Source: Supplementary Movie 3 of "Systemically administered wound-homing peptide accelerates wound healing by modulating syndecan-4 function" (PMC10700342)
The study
The authors work with CAR, a short peptide already known to home to wounds and to need heparan sulfate proteoglycans to bind cells. They study mouse skin wounds and cultured cells, and test whether syndecan-4 (SDC4), a heparan sulfate proteoglycan on the cell surface, has a part in how cells respond to the peptide.

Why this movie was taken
It is a scratch wound assay combining peptide treatment with SDC4 knockdown. HaCaT human keratinocytes on fibronectin were grown near confluence and scratched with a pipette tip. Brightfield time-lapse, no fluorescent marker. Nine panels. Columns: NIL (vehicle), CAR (10 µg/ml), mCAR (10 µg/ml of a mutated control peptide). Rows: CTRL KD (control siRNA), SDC4 KD #1 and SDC4 KD #2 (two different siRNAs against SDC4). In each panel the cell-free gap runs horizontally between two cell sheets. 30 min per frame, 17 h in total; no printed clock or scale bar.

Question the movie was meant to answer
How do the cell sheets and the gap change over time in each condition, and do peptide treatment or SDC4 siRNA make any difference?

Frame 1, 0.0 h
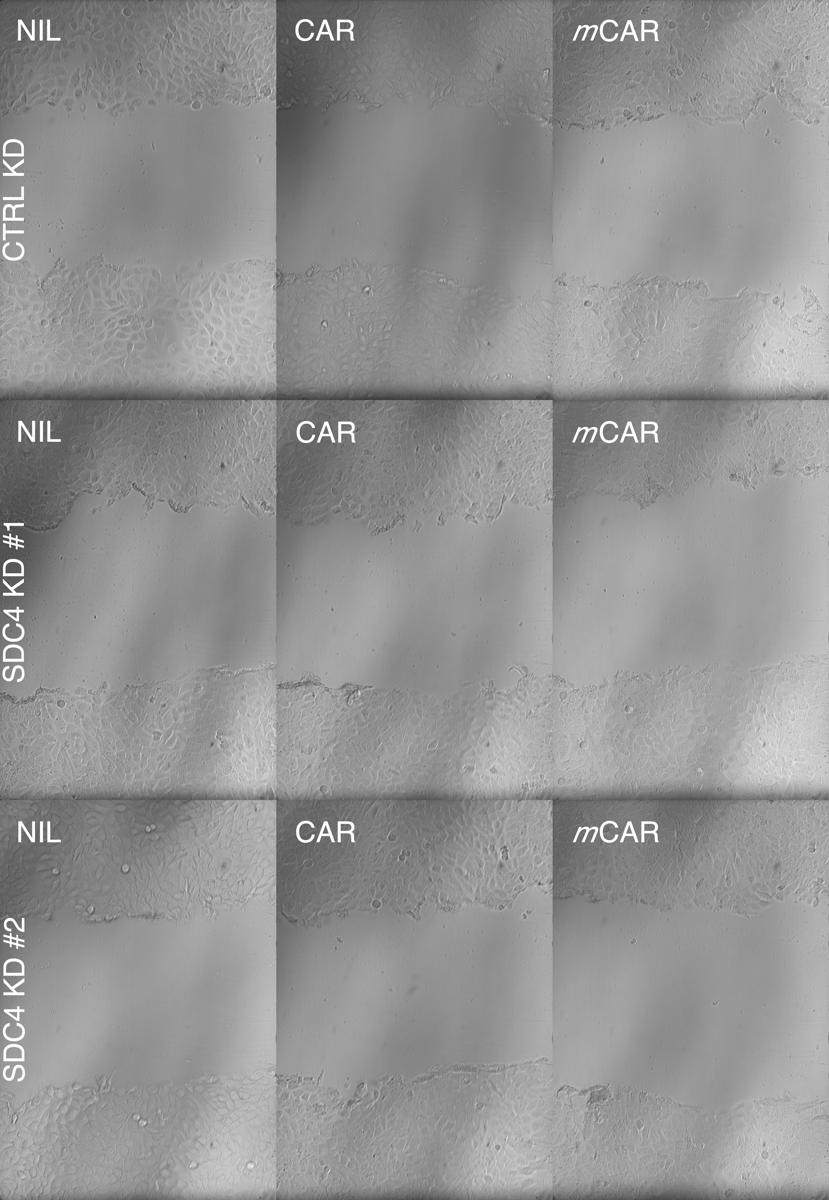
HaCaT keratinocytes form an epithelial sheet held together by cadherin junctions and desmosomes and attached to fibronectin through integrins. When a scratch removes their neighbours, edge cells normally polarise toward the free space, push out Rac- and Arp2/3-driven lamellipodia, build new adhesions and pull the followers along through their junctions. In other cells, syndecan-4 binds fibronectin through its heparan sulfate chains and cooperates with integrins, signalling through PKCα to Rac1 and adhesion turnover. CAR needs heparan sulfate to bind cells, so the experiment asks whether the peptide alters sheet advance and whether any such effect needs SDC4; mCAR tests sequence specificity, and two siRNAs guard against off-target effects.

The sheets have just been wounded and have not visibly begun to migrate. In all nine panels packed, cobblestone-like cells face a bare gap, and their margins are ragged, with folded or torn material where the tip peeled cells away and no obvious broad lamellipodia. Knockdown cells still form attached, nearly continuous sheets, so SDC4 depletion has not grossly prevented adhesion, although knockdown efficiency cannot be judged here. The few rounded cells could be dividing or loosely attached. Gaps are similar but not identical, somewhat wider in the two SDC4 KD mCAR panels, so advance must be judged against each starting width.

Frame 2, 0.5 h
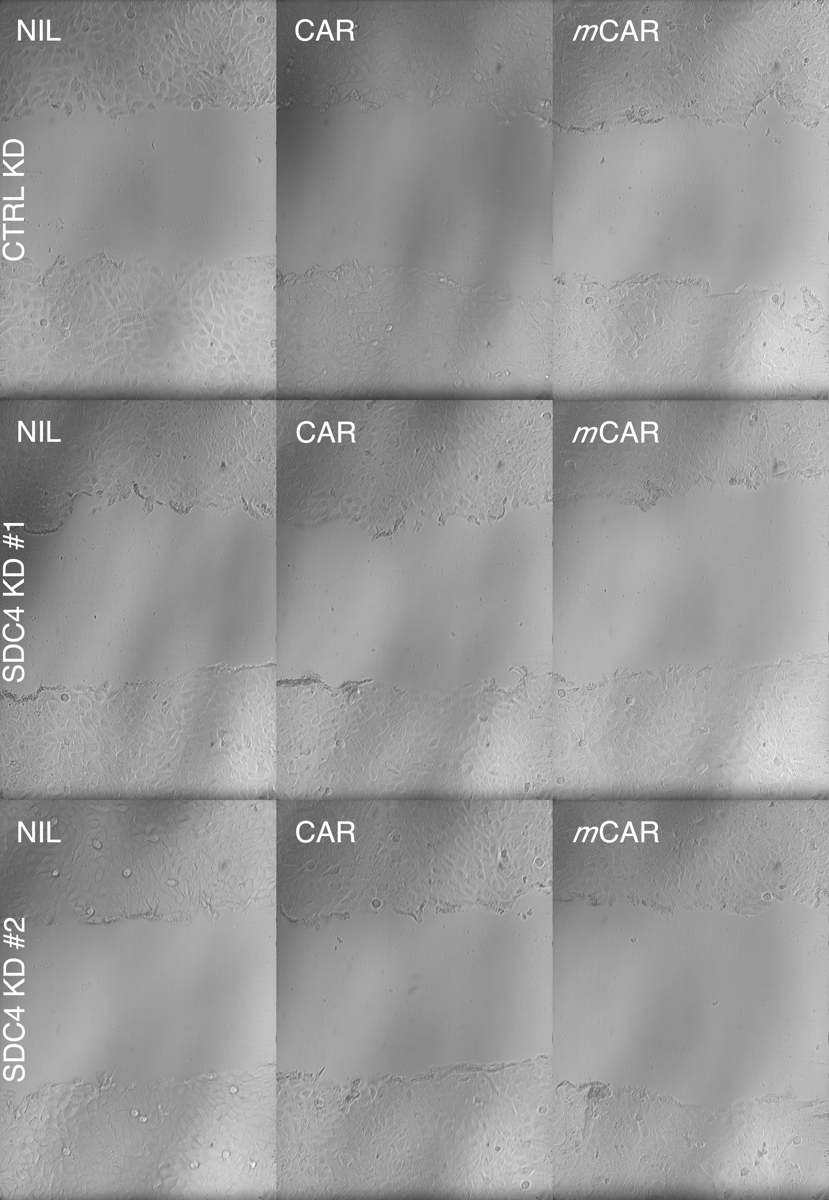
Most sheets are already starting to slide into the gap. In the eight panels other than CTRL KD CAR both margins have shifted slightly inward, together taking about 1-4% of the gap, and the torn, folded material rides along with them. Cells several rows behind move the same way, so this is a joined layer expanding. Release of crowding, cell spreading on fibronectin or early traction could each drive it; any thin lamellipodia would be hard to see at this magnification. Cell outlines within the sheets look softer, which could be flattening but is as likely a small focus change.

The sheets are active inside too, because scattered rounded cells change between frames, most clearly in SDC4 KD #2 NIL, where several more stand out in the lower sheet. These could be cells rounding for mitosis or loosening from the substrate; no daughter pairs are clear enough to decide.

The CTRL KD CAR margins have not visibly moved, so CAR gives no early advantage here, and both siRNA rows move about as far as the control vehicle and mCAR sheets.

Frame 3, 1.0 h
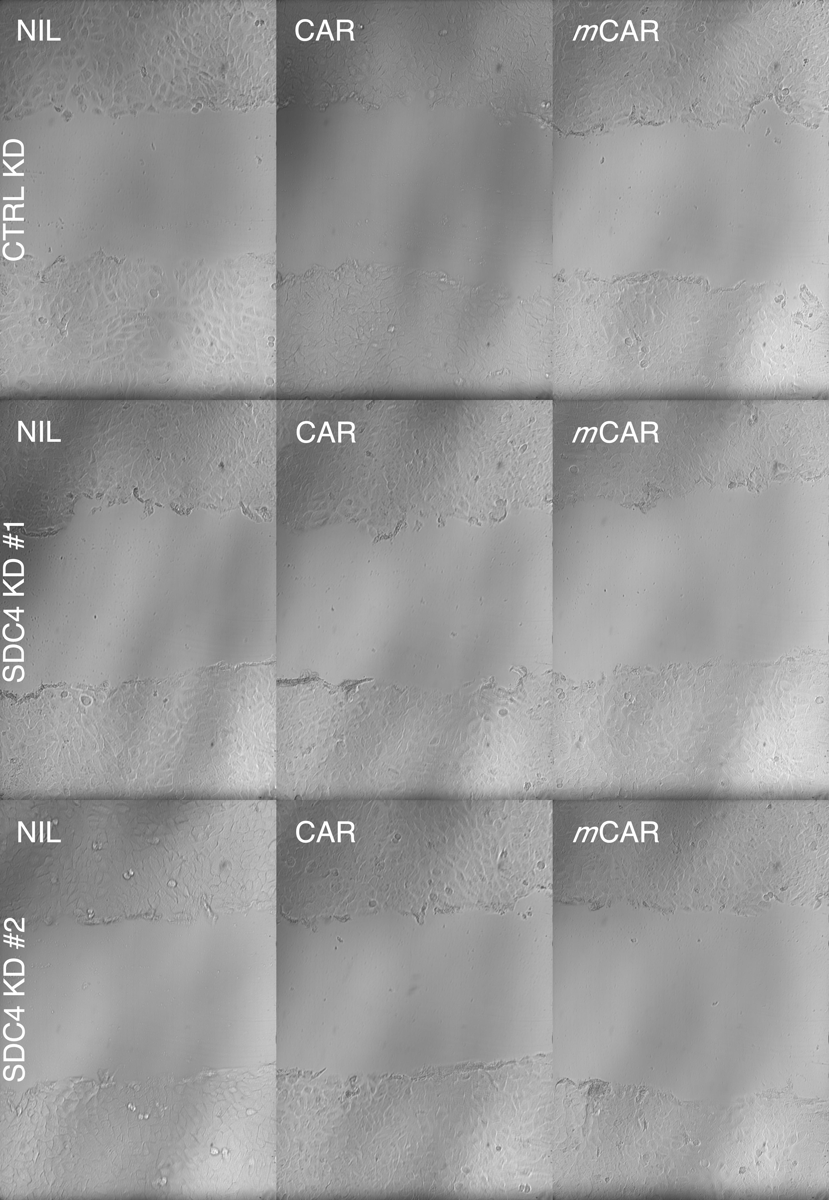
The sheets keep creeping into the gap without any obvious pause. Torn, folded material marks the same stretches of margin, including both edges of SDC4 KD #1 NIL and CAR, but it is being carried forward with the cells beneath it. In the eight panels other than CTRL KD CAR the gap has lost about 4-6% since wounding. Cells behind the margins move too, which fits a crowded sheet expanding as its edge cells spread on fibronectin, though spreading and active crawling cannot be separated here. CTRL KD CAR has hardly moved.

Division is now well supported. In SDC4 KD #2 NIL, a single rounded cell in the upper sheet has become a close pair in the same place within half an hour. In the lower sheet two neighbouring rounded cells have each become two smaller ones, as expected of cells completing mitosis. In SDC4 KD #1 NIL, a large cell has rounded up just behind the lower edge, perhaps entering mitosis or swelling after scratch damage.

Neither SDC4 siRNA slows this first movement, and CAR does not speed it.

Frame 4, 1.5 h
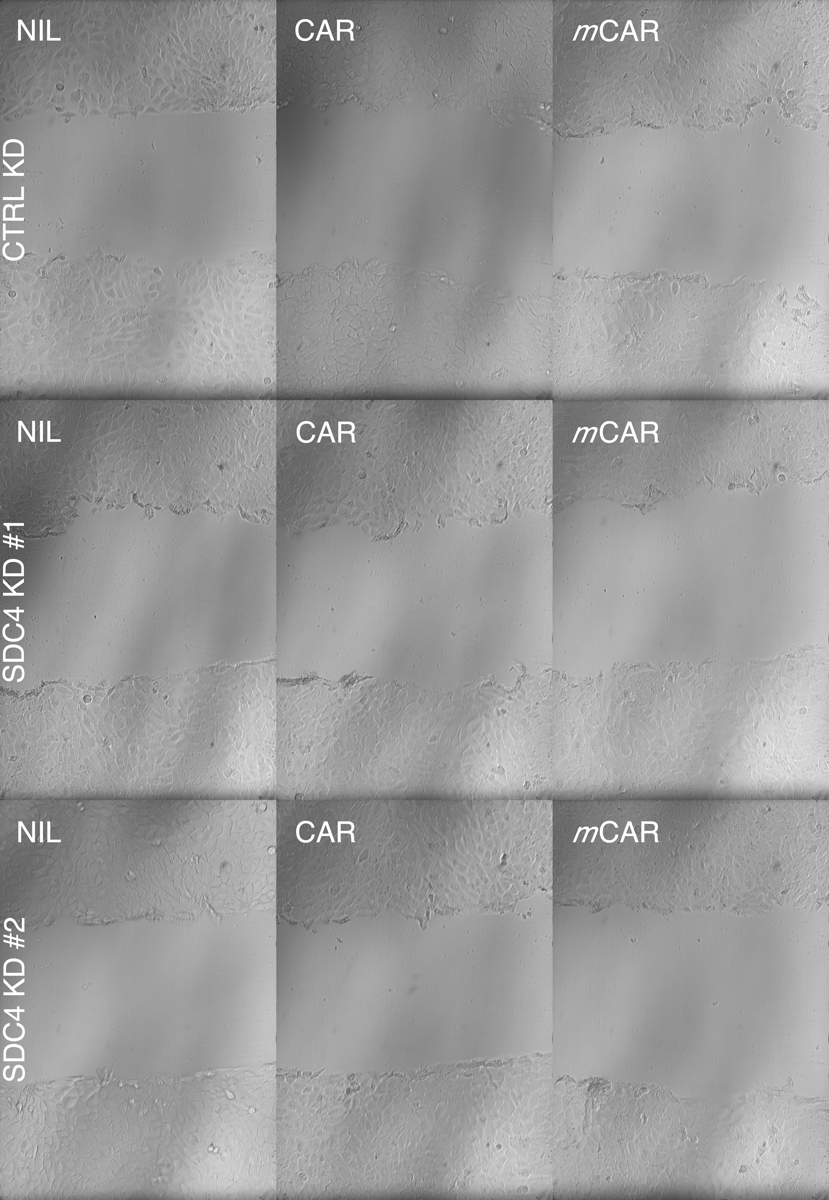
The sheets are still edging forward rather than waiting in a lag. In eight of the nine panels both margins have moved in again, leaving about 92-95% of the starting gap. The torn folds have travelled with them, as in SDC4 KD #1 NIL and CAR. The slight creep seen in control NIL at 1.0 h has continued a little. CTRL KD CAR is the exception, with nearly all of its gap left and only a first hint of movement. Edge cells are probably still repairing and polarising, with protrusions too thin to resolve here.

Rounded cells turn over faster than the edges move. In SDC4 KD #2 NIL, the close pair in the upper sheet stays in place but loses its bright rims, which fits daughters respreading after division. Most of the lower-sheet pairs have flattened too, probably for the same reason, while another rounded cell there has become a pair. The large rounded cell in SDC4 KD #1 NIL looks smaller but undivided, leaving mitosis or recovery from swelling possible.

Knockdown sheets have started as promptly as control NIL and mCAR, so SDC4 depletion does not visibly delay the start.

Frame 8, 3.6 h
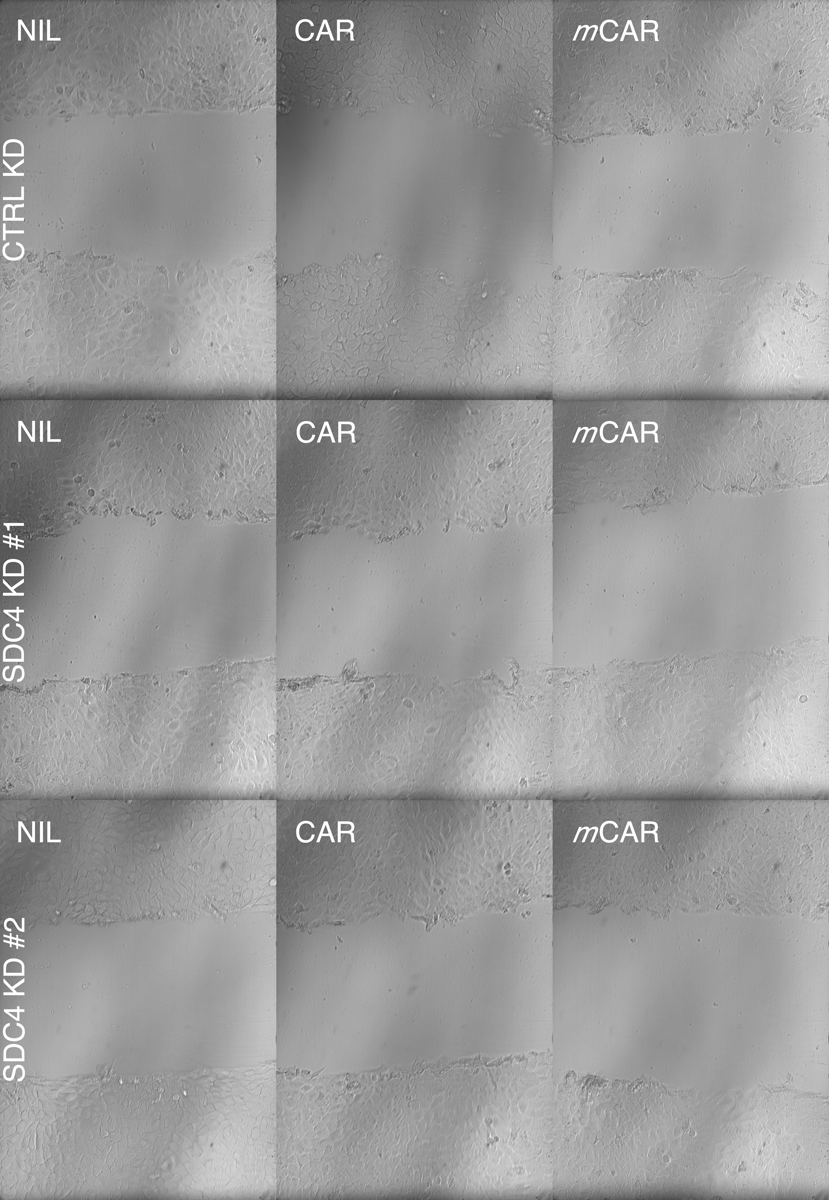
The sheets are repairing their edges while their advance becomes uneven. CTRL KD NIL and SDC4 KD #2 NIL have practically stopped since 1.5 h, whereas most other panels have lost a further 3-7% of their gap. In SDC4 KD #1 NIL, the scalloped lower margin has become a straighter front as cells fill its notches. Edge cells are probably spreading on fibronectin and re-forming junctions with neighbours, perhaps helped by an actin cable, though no cable can be seen here. Upper-edge folds in SDC4 KD #1 NIL, flaps in its CAR partner and a tuft on the upper edge of SDC4 KD #2 NIL persist, so the sheets clear torn tissue unevenly.

The large rounded cell in SDC4 KD #1 NIL split into a close pair at 2.1 h, and flat cells then lay in its place, which favours mitosis over damage. A separate dark body now sits on the edge beside them. New rounded cells appear behind the upper edge, either dividing or loosening.

CTRL KD CAR has begun to move, but with about 92% of its gap left it has only caught up with the others, so CAR has no net advantage yet.

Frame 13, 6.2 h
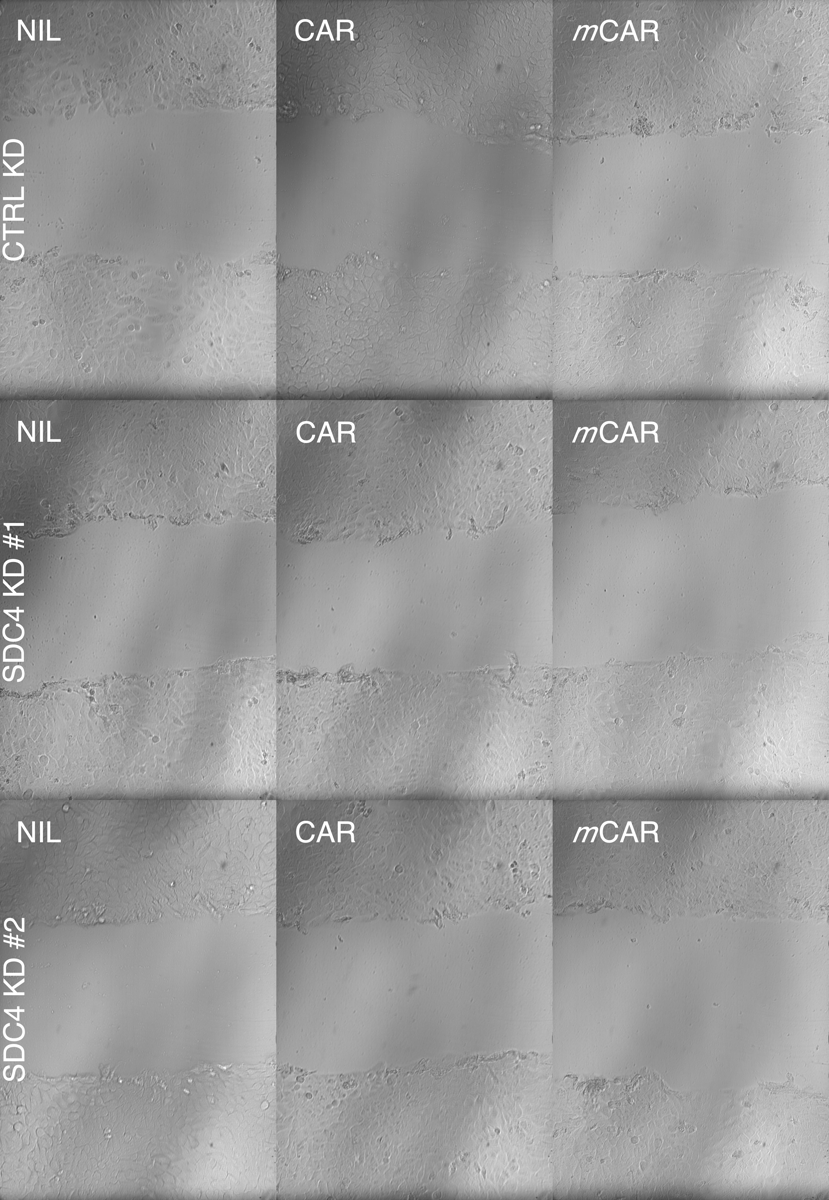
The control sheets given CAR are now the fastest movers. Since 3.6 h the CTRL KD CAR fronts have taken about another tenth of the starting gap, mostly from the upper sheet toward its stepped end, while the other eight panels have lost at most about 4%. The early advance of those sheets has mostly faded, whereas CAR-treated control cells are speeding up. Because CTRL KD CAR started late, its total closure is still within the range of the others. Margins are also being tidied. In SDC4 KD #1 CAR one lower-edge flap has folded down though a hooked one stays upright, and loose tissue on the upper edge of CTRL KD mCAR has gathered into a compact clump. Junction-linked actomyosin contraction could pull torn tissue together this way, although passive settling would look similar.

Division continues. In the upper sheet of SDC4 KD #2 NIL, a single rounded cell became a close bright pair within half an hour, then lost its bright profile, as expected if daughters separated and respread. SDC4-depleted cells can therefore probably still divide. The persistent dark cluster in SDC4 KD #2 CAR looks more like loose or dying cells.

The CAR-treated knockdown sheets show no such acceleration.

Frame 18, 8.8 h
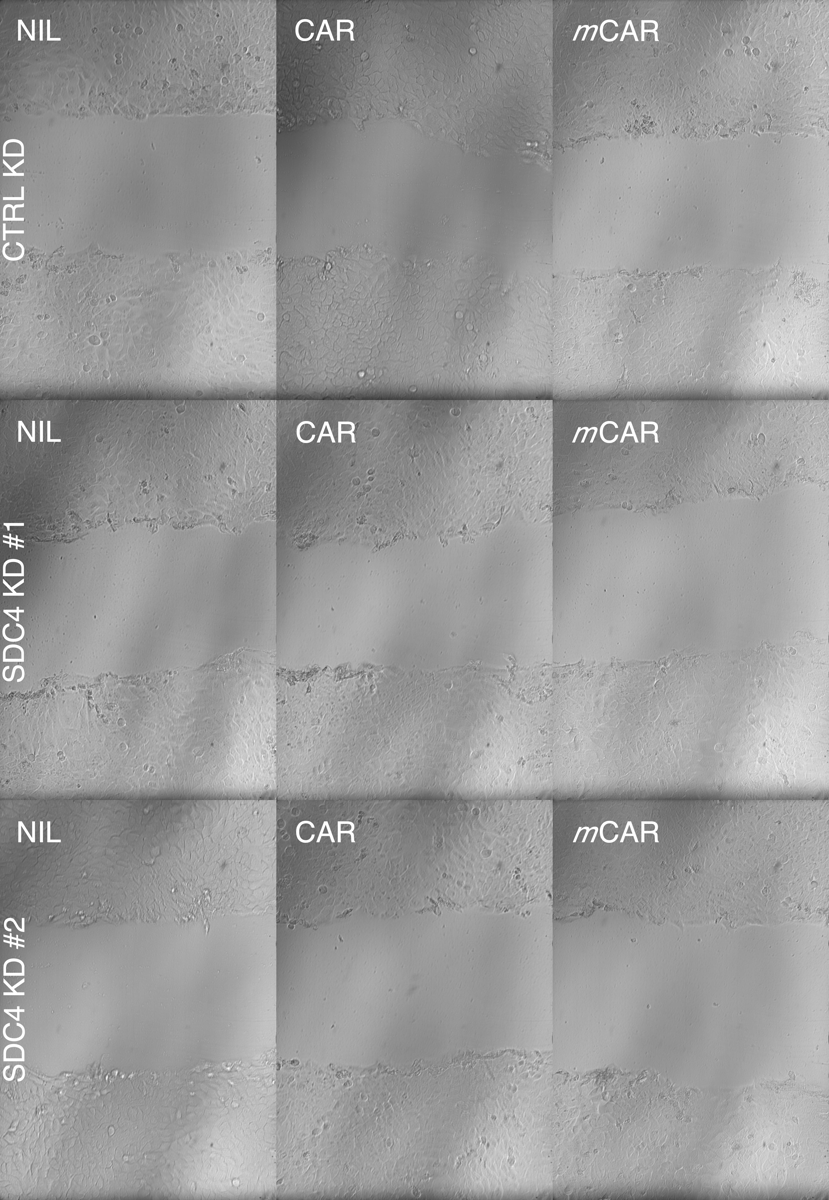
The control sheets given CAR keep accelerating and now lead in total closure. Both margins of CTRL KD CAR have moved further into the gap, most clearly toward the stepped end of the upper sheet, and the cells behind remain joined. About 71% of the gap is left. This is collective migration, probably powered by lamellipodial traction on fibronectin and transmitted through junctions. CTRL KD NIL and mCAR have resumed creeping at about half that pace, with about 84% and 79% left.

CAR does not give the knockdown sheets this boost. SDC4 KD #1 CAR creeps at the pace of control NIL and mCAR. SDC4 KD #2 CAR makes no net gain, because part of its upper edge has drawn back while its lower edge creeps in. That is what would be expected if the CAR response needs SDC4, perhaps because CAR engages its heparan sulfate chains and alters adhesion turnover. SDC4 KD #1 CAR is still only slightly behind in total, however, and the torn edges could also slow these sheets.

In SDC4 KD #2 CAR, large rounded cells come and go and the cluster thins, suggesting some division or detachment rather than only persistent dying cells. The tuft on the upper edge of SDC4 KD #2 NIL still projects, now thinner and longer.

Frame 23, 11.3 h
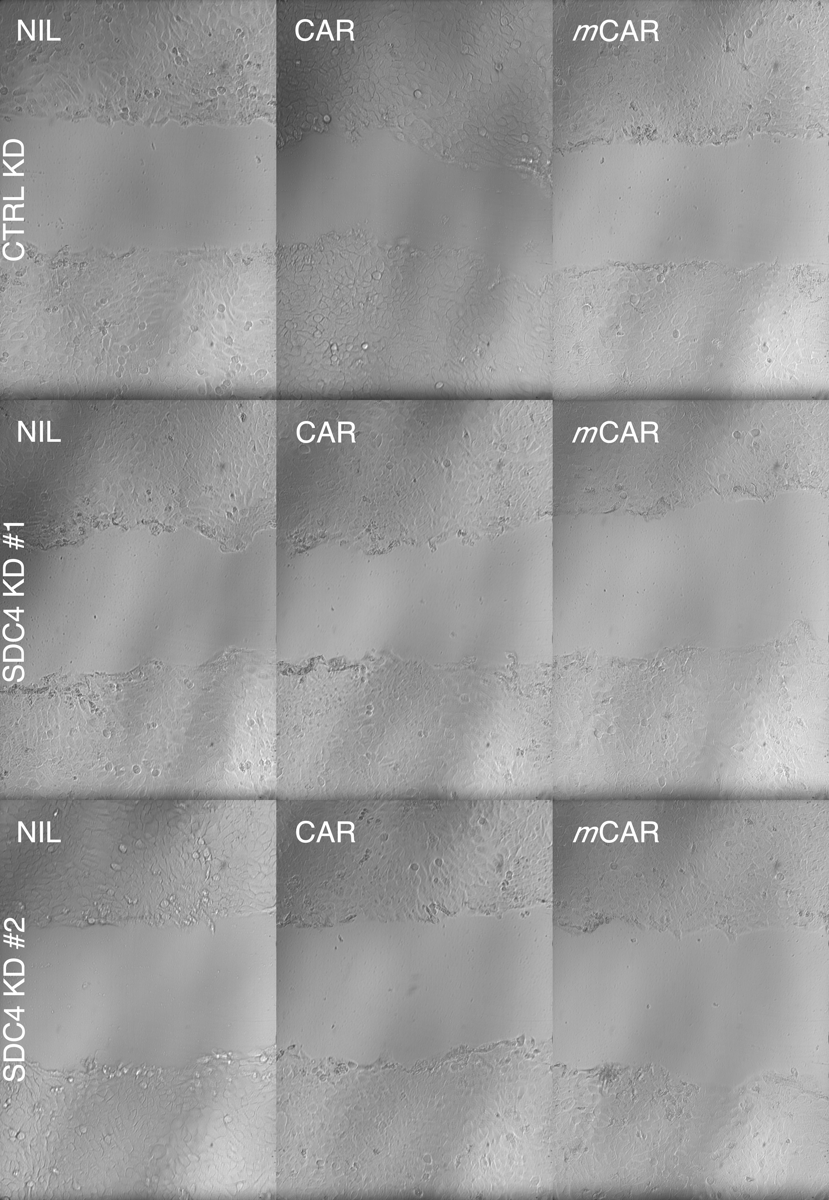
The control sheets given CAR keep moving as joined fronts and are pulling away. Both CTRL KD CAR margins have gone further into the gap, leaving about 54%: the stepped end of the upper sheet leads, and the lower edge bulges forward. Cells behind the fronts stay connected, as expected if leaders pull on fibronectin and followers are drawn along by their junctions. CTRL KD NIL and mCAR creep on at roughly 40% of that speed.

SDC4-depleted sheets are not immobile. In SDC4 KD #1 NIL, part of the upper edge has pushed out a rounded tongue over these hours, probably a local leader group. SDC4 loss therefore does not abolish protrusion. With CAR, both knockdowns advance about as fast as control NIL and mCAR, though SDC4 KD #1 still carries its dark lower fold. What they lack is the extra speed CAR gives control cells, not basic migration. This strengthens the case that the CAR response needs SDC4, although torn edges may contribute.

In SDC4 KD #2 NIL, the upper-edge tuft still projects, while rounded cells cluster behind it, dividing or loosening.

